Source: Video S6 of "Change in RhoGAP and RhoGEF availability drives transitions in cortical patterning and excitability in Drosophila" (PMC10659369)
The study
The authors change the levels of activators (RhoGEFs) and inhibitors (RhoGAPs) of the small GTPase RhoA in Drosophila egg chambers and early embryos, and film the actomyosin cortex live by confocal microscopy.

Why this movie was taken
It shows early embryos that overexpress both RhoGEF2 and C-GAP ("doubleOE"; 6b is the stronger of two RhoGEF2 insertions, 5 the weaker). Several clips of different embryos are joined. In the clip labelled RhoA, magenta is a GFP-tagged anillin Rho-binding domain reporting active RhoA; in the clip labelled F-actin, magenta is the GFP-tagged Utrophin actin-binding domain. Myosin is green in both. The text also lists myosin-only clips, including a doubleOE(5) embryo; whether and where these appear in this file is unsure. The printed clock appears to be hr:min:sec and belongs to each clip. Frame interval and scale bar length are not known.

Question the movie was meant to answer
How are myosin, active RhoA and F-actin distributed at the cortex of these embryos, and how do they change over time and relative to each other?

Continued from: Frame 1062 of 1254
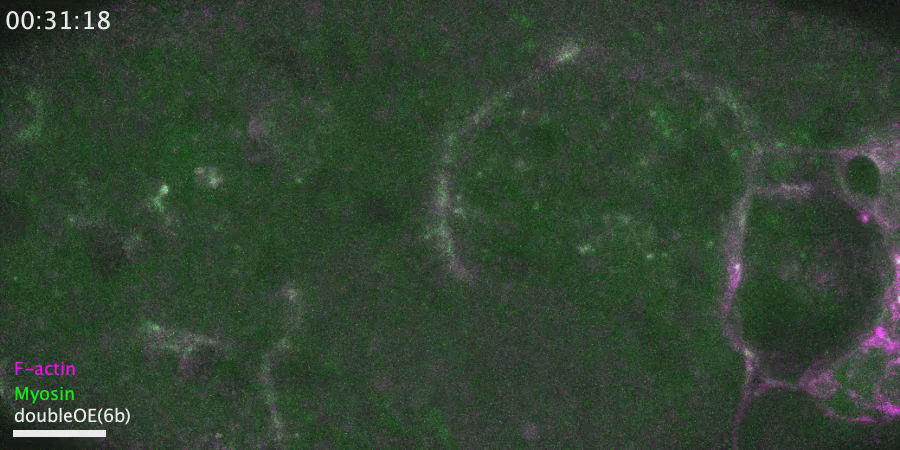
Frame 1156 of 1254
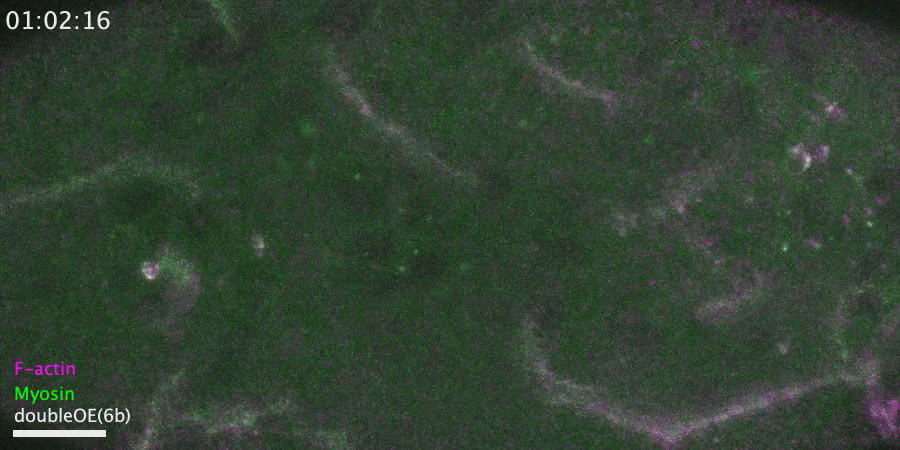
The continuous cortex keeps generating actomyosin fronts as the walled compartment withdraws. From minute to minute the strands still start beside the compartment's wall and move away from it, repeating every three to four minutes until at least 43 minutes, for example from 34 to 36 minutes and again from 37 to 39. Later the pattern becomes less orderly: branched junctions and oblique strands appear, and fronts also enter from the embryo's margin.

From about 36 to 52 minutes, the F-actin-rich wall moves steadily toward its end of the embryo, and by 1:02:16 only an F-actin clump remains there. Over the same period, an F-actin patch at the opposite side stays put, then appears farther away. If it is one structure, simple drift cannot explain the wall's retreat; contraction or changing depth could.

Fronts now form in space the compartment has vacated, as at 50:17, and still travel away from that end. The cell mass was therefore probably not required as their source: cortex laid down or exposed there becomes excitable too. The interval ends with a long, angled front carrying both proteins.

F-actin and myosin still largely coincide in these brief fronts, whereas the longer-lived wall stays richer in F-actin. Actin structures thus probably outlast strong myosin association.

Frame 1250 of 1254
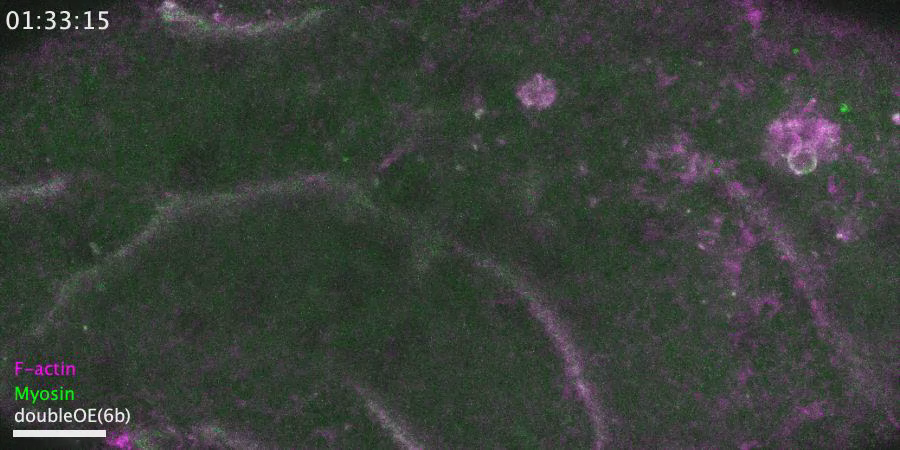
The cortex now runs two activities side by side: actomyosin fronts keep sweeping the surface, while F-actin rebuilds around the end from which the walled compartment had withdrawn. That withdrawal was therefore not a permanent loss of cortical actin there.

The waves become regular again. In the last twelve minutes, an arc passes the same place far from the rebuilding end about every three minutes, as at 1:27:15, 1:30:15 and 1:33:15, and sweeps sideways across the embryo. Between passages another arm moves toward the rebuilding end, and arms that had been joined part. Fronts thus no longer only travel away from that end. Strands near it are richer in F-actin, while those farther away carry relatively more myosin, so local actin assembly probably sets their composition.

A small ring carrying myosin and F-actin appears near this end by 1:07:16. F-actin collects beside it, and by about 1:19 a dense rounded patch surrounds one or more ring-like outlines. From then on the rings change in number and brightness from minute to minute, and a bright one sits at the patch's edge at 1:33:15. Their similar size and repeated return argue against a single closing contractile ring; they may coat vesicles or infoldings. The patch resembles an actin cap, but no nucleus is marked. A second F-actin patch, with little myosin, and ragged filaments are present by the end.

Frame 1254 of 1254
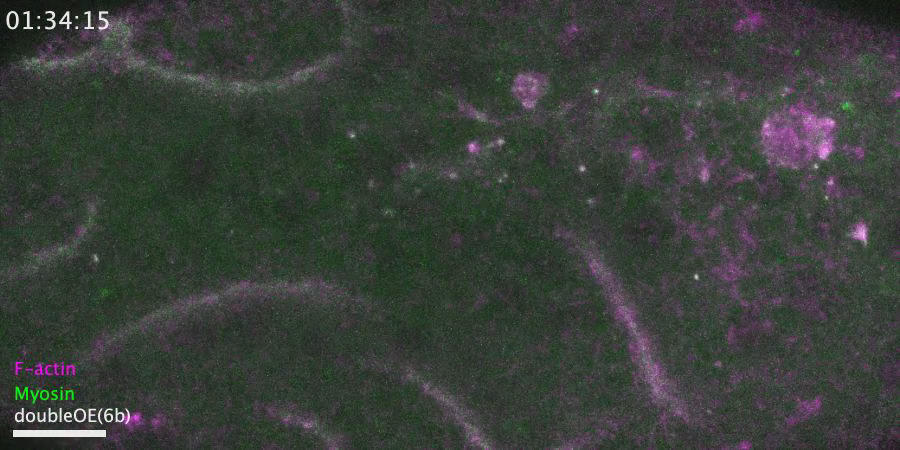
The surface cortex is still excitable, and its actomyosin fronts move within a minute while the F-actin patches hold their places. The long curve seems to break in two: one half shifts toward its concave side, and the other arm and the shorter strand behind it both move toward the F-actin-rebuilding end. The arc at the margin also sweeps inward. Both rounded patches barely move, so whole-embryo drift cannot explain this. The same parting happened three and six minutes earlier, so a chance breakage and recoil is unlikely; each arm probably assembles ahead and disassembles behind, and the curve divides because its arms travel different ways.

Myosin and F-actin peak together across the advancing arm, with no clear leader. The arm nearest the rebuilding end is richer in F-actin, fitting local control of composition. The bright ring disappears from the large patch's edge, leaving denser F-actin, another of the brief ring appearances there or a change of focal plane, and the ragged F-actin band beside it disperses.

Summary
RhoGEF2 activates RhoA and C-GAP inactivates it. Active RhoA drives myosin II activation and actin assembly. In the RhoA-reporter embryo, an uneven cortex perforated by rounded areas (0:00), which the authors attribute to failed cellularization, lost its bridges and opened a broad depleted area by about 18 minutes. RhoA-rich pieces were then stretched and regathered as myosin strands came and went (20–29 minutes). From about 41 minutes, myosin fronts left the remaining mesh every few minutes toward the emptied end, while the mesh withdrew the other way. After an unseen 25 minutes, probably in the same embryo, fronts arose near mid-embryo about every four minutes and spread both ways (1:25–1:48).

In the F-actin embryo, probable remnant cells and a large walled compartment occupied one end. Actomyosin fronts crossed the continuous cortex about every three and a half to four minutes, at first away from the cells. The wall withdrew by 1:02, F-actin rebuilt there from about 1:07, and fronts ran in several directions about every three minutes by 1:22–1:34. The cortex therefore behaves as an excitable sheet, with travelling contractile fronts and longer-lived RhoA- or actin-rich structures. Focus and drift complicate many individual changes.

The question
The movie answers this largely. In the early mesh, active RhoA and myosin overlap only in part: myosin lines gaps beside RhoA patches (frame 502), and RhoA-rich clusters outlast nearby myosin (602–648). In the travelling fronts the order is consistent: diffuse active RhoA lies ahead of myosin (742–802 and 814–952), by an estimated few seconds. F-actin and myosin peak together in moving fronts (1024–1254), whereas cell borders, the wall and patches are F-actin-rich and longer-lived. RhoA and F-actin are never imaged together, so their relation is indirect. Two fronts that met at 1:40:44–1:41:14 vanished without crossing.

The file opens with myosin-only clips: a doubleOE(5) embryo, then doubleOE(6b) in close-up and as a whole embryo. Myosin bands recur in all of them, so the waves do not depend on the RhoA or F-actin reporter. This file has no control. In the companion mesoderm movie, wild-type embryos and those overexpressing either regulator alone keep a regular cell array with myosin inside the cells, while double-overexpressing cells are misshapen and rip apart. Large fronts are thus linked to the double overexpression, but failed cellularization, which leaves a continuous cortex, may be part of the reason.

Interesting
1. Compact RhoA-positive clusters persist for minutes with little myosin (about 20–35 minutes) and stay outside the later waves. They could be spent contractile fragments, membrane infoldings or reporter aggregates. I am confident they exist but unsure what they are. Imaging a reporter that cannot bind RhoA, together with a membrane marker and active Rok, would separate these.

2. Fronts travel at about half to one scale-bar length per minute, recur every three to four minutes and move past yolk-like bodies that only sway. RhoA leading myosin, and fronts vanishing on meeting, fit an excitable RhoA circuit. Co-expressing a GEF and a GAP produces comparable Rho waves in frog oocytes (PMC9206115). My confidence is high that these are waves, and moderate for the delay, because the reporter has its own binding kinetics. Seconds-scale imaging of RhoA, C-GAP and F-actin together would show what ends each front; Rok inhibition would show whether contraction is needed.

3. F-actin rebuilds as rounded patches with little myosin, one holding small rings that come and go (1:07–1:34). These could be actin caps, coated vesicles or infoldings. Their presence is clear, their identity uncertain. Z-stacks with nuclear, centrosome and membrane markers would identify them, and Dia or Arp2/3 inhibition would show which nucleator builds them.

